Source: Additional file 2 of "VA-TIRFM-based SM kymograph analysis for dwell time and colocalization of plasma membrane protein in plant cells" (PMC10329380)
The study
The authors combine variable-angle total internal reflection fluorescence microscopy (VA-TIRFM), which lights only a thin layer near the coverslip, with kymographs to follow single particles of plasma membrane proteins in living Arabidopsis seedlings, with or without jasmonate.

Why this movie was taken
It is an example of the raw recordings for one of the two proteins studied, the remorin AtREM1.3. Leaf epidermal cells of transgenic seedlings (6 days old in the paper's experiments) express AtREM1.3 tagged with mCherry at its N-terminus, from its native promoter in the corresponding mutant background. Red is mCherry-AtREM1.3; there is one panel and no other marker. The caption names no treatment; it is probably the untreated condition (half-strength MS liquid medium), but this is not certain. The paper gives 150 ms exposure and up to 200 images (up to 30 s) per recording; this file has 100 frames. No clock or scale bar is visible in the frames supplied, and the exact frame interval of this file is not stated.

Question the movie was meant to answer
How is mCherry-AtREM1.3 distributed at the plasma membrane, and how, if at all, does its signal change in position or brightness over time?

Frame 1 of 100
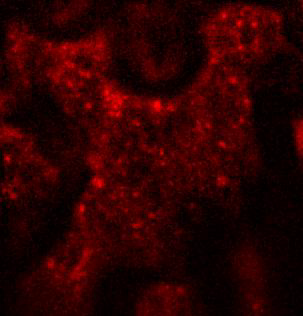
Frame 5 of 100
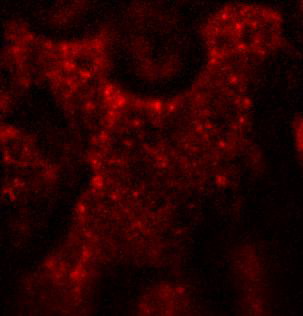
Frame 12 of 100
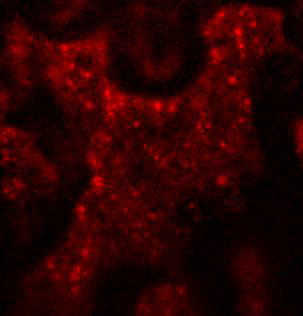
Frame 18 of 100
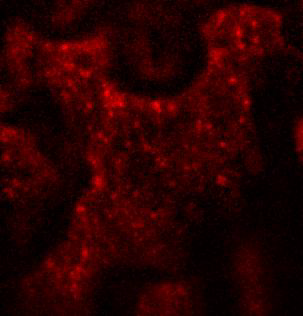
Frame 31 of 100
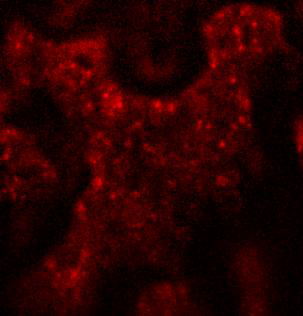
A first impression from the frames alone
One remorin cluster travels in moves and pauses, once backward, among fixed neighbours. Seen: a bright cluster advances in frames 1-12, rests, shifts forward around 33-43, moves back around 56-61, rests, then advances again in 88-100. It ends about three spot widths from its start, close to a stationary cluster, while spots beside it stay put. Known from other work: REM1.3 nanodomains are usually very stable. Inference: the pauses could be confinement zones or a hop-like walk along a cortical track or a domain boundary. A vesicle or other compartment just under the membrane fits equally well. The single axis of travel and the reversal are what make it unusual.

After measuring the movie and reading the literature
One remorin spot wanders while its neighbours stay
In one Arabidopsis leaf skin cell, 1 of 32 remorin spots that could be followed through nearly the whole recording moved about three spot-widths in runs and rests, but this single track cannot show whether it is a sliding membrane patch or a small compartment just beneath the membrane.

First, what could not be tested: there is one colour, no cytoskeleton or endosome marker, no drug and no second remorin movie. The cause of the movement is therefore open.

What is seen. Remorin clusters in this leaf epidermal cell mostly stay put; one in the upper right lobe does not. It forms one unbroken track over 100 frames: a run in frames 1-10, rest, a second run in frames 35-41, a slow creep, a slip back of about 3 px by frame 64, rest, and a last run down and left, ending beside a stationary spot. Its range is 16.5 px, about 2.8 spot widths, against a median of 3.7 px. It is 1 of 32 near-full-length tracks with a range of 10 px or more. Field drift is at most 0.16 px, and the lobe with the spot masked shifts at most 0.25 px per axis. Net of four neighbours the moves are +8.3, +4.3, -2.9 and +6.7 px. Three corrections to the first reader: one neighbour creeps 9 px, another moves back with the spot during the reversal, and the last run leaves the axis.

Artefacts. The file is block-compressed and a block edge lies between two rest positions. A simulated steady spot through JPEG became uneven, yet never stopped, ran and reversed to this extent.

Meaning. The spot keeps its direction more than a random walk (p = 0.001-0.003, even allowing for choosing the widest of ten walkers), and ranks first of 70 tracks. But subtracting one neighbour weakens this to p = 0.05, and without the first and last runs p = 0.07. The pauses (p = 0.07), top speed (p = 0.24) and straightness (p = 0.09) do not exceed a random walk. Confinement zones are unsupported. An intermittently driven compartment or patch, 50%, is preferred over a mobile random walker, 27%.

Source paper. It describes remorin spots only as mobile in a diffraction-limited way with limited trafficking, and its remorin kymographs are nearly straight. Fig S3E shows this very cell, labelled jasmonate and co-expressing AtRGS1-YFP, so the movie is probably not untreated. The panel crops away the moving spot.

In print. REM1.2 molecules are mobile in leaves, REM1.3 domains are stable in hypocotyl, and flotillin spots travel about half a micrometre. A rare mobile remorin spot is a modest new case of a known kind.

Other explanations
1. Random walk of an unusually mobile cluster (27%). For: pauses p = 0.07, speed p = 0.24, elongation p = 0.09; middle of the track alone p = 0.07 for persistence. Against: whole-track persistence, p = 0.001-0.003.
2. Passive transport by local cortex deformation or by changing contact (15%). For: one neighbour shares the reversal, another creeps 8.9 px, and persistence weakens to p = 0.05 when one neighbour's motion is subtracted (subtraction also adds noise). Against: masked lobe registration at most 0.25 px; dark-hole positions uncorrelated (r = 0.09, 0.19; crude).
3. Compression artefact (under 5% for the motion; it may sharpen the pauses). The rests at y 31 and 33 straddle the block edge at y 32 and the spot hugs the one at x 240. A simulated steady spot through JPEG at qualities 75-10 gave 8-frame advances of 0.4-3.5 px, never the real -2.9 to +6.3; at low quality position errors reached 1.9 px, and the actual codec is unknown.
4. Fixed sites lighting in sequence (under 5%): the peak occupies intermediate positions and slopes continuously in the kymograph.

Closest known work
Nearest: PMC12048157 (opened at passages): Arabidopsis REM1.2 'appeared mobile in leaves', with small, potentially short-lived domains near 70 nm, unlike static potato StREM1.3. Same: mobile group-1 remorin in leaf. Differs: single molecules by spt-PALM. Left as new: one bright AtREM1.3 spot covering about three spot-widths in runs and rests.
PMC6601011 (opened at passages): native-promoter YFP-REM1.3 in highly stable 231 nm domains in hypocotyl; matches most spots here, not this one.
PMC5536944, PMC6258466 (opened at passages): REM1.3 molecules confined or immobile; PVX raises mobility.
PMC7084554 (opened at passages): Flot1-GFP spots by VA-TIRFM, 77% long-distance motion, peak 0.54 um. Same method and kind of movement, other protein.
PMC9127874 (opened at passages): AtFlot1 foci wander more than AtHIR1.
PMC8750215 (opened at passages): remorin 6.6 clusters relatively stable, collide with microtubules.
PMC7821329 (opened at passages): REM1.2 restrains PIN2; no moving remorin cluster in the passages.

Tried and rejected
Field drift; frozen blocks (none in 99 intervals); lobe deformation; following the dark holes (crude); codec stepping. A second wide-ranging track at (101, 237), 13.4 px and persistence 0.24, gave a flickering broken kymograph and was not counted as a repeat. My first view that the field matches no figure was wrong: it matches Fig S3E. Absolute speed is not reported because the frame interval of this file is unknown.

